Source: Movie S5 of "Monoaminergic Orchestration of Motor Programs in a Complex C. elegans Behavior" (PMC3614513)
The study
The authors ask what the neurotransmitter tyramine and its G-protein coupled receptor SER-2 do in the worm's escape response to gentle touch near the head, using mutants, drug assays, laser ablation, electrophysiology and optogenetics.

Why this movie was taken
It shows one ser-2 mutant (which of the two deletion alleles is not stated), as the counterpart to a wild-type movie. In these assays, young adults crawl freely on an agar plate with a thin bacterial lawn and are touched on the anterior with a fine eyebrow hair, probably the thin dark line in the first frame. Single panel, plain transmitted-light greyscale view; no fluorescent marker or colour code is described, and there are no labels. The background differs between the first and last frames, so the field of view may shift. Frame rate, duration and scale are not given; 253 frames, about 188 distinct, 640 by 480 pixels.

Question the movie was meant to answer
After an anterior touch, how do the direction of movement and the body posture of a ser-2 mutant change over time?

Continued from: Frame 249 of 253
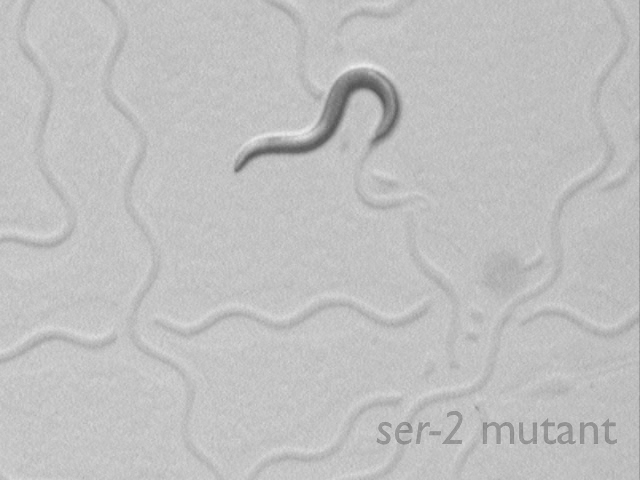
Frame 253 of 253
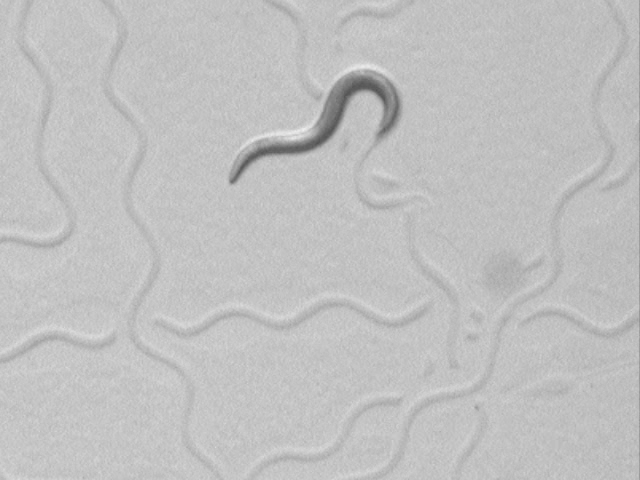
The mutant is still crawling forward and has not gone back to complete the omega. The deep U and the outward bend ahead of it hold their places on the lawn, while the nose advances and the tail draws further up into the U, leaving a little more empty groove behind it. AVB/PVC therefore probably still drive the B-type motor neurons, with little slip.

The head's shallow dip becomes slightly deeper as it advances, supporting the earlier reading that the muscles shortened in the failed turn are contracting again as part of the ordinary rhythm. This makes a lasting inability of those muscles to contract less likely. It fits a defect limited to the turn, when tyramine acting through SER-2 would probably reduce GABA release from RME and VD neurons, but a weak SMD or RIV turning command remains possible.

All the movement comes with the single new picture at the end, so it shows neither a pause nor a lurch.

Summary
A crawling worm passes alternating body bends, made as cholinergic motor neurons contract one side and GABAergic D-type neurons relax the other. From other work, anterior touch excites ALM and AVM, which favour the backward command neurons (AVD, AVA). Tyramine then quiets the head through LGC-55. No time scale is given, so times here are frame numbers; each picture is held for four frames.

The hair was drawn across the neck around frames 12–13, and the mutant was clearly backing by frame 25. It backed until about frame 188, covering roughly 2.4 body lengths. Backing slowed gently, from about 7% to 5% of body length per new picture, and fell further just before the end. Seven bends arose in turn at the tail. Five ran to the front, each staying almost fixed on the lawn, with no obvious independent head swings. The sixth had reached the front quarter of the body when backing stopped. It deepened with a curl of the head into an open U, then passed tailward as the worm crawled forward until frame 253. The touch response, reversal and turn onset therefore worked without SER-2, but the omega never closed. Persistent GABA release from RME and VD neurons is a probable cause, though the movie does not show it.

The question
After anterior touch, this ser-2 mutant goes from little net movement to a long reversal (about frames 17–188), a head-led turn (about 181–212) overlapping with the switch to forward crawling, and forward crawling from about frame 200. Its posture is an alternating wave with deep tail curls while backing, then an open U. The nose comes within about a body width of the trunk but neither touches nor slides along it.

In the paper's wild-type movie, the animal also makes a long reversal, but its nose reaches the trunk and slides along it, keeping the loop closed for about ten pictures. The movie thus answers the descriptive question clearly for one animal, although absolute speed cannot be given. It answers only partly what SER-2 does, because the ventral side cannot be identified and neuronal activity is not visible. In other work, 55% of ser-2 mutants closed the turn against 84% of wild type, and SER-2 acted in both head RME and body D-type neurons [PMC6062986]. One open turn fits that reduced probability but does not prove it.

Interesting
First, the worm leaves roughly opposite to its initial heading without closing the omega. Its body axis rotates about 60° during the curved reversal and about 110° in the turn, near 170° in all. I am fairly sure of the change itself, but not how typical it is. Tracking many wild-type and mutant animals would show whether reversal curvature compensates for shallow turns.

Second, the turn grows from a backward wave: the bend that becomes the U was a tail hook around frame 132. It deepens just as backing stops. Confidence is high for the shared bend, moderate that an added head contraction deepens it. Other work describes turns as a head-curvature pulse on top of the body wave [PMC5030097], so a weak pulse could leave the turn open. Calcium imaging of AVA, RIM, RME, SMD and RIV during touch could test this.

Third, the side that shortened in the failed turn bends again during forward crawling (frames 249–253). The muscle is therefore not permanently weak, and the defect may be specific to the turn. Confidence is moderate, since this bend is shallow. Curvature maps, with SER-2 restored separately in RME and in VD neurons, would separate excess inhibition of head and trunk from a weak turning command.

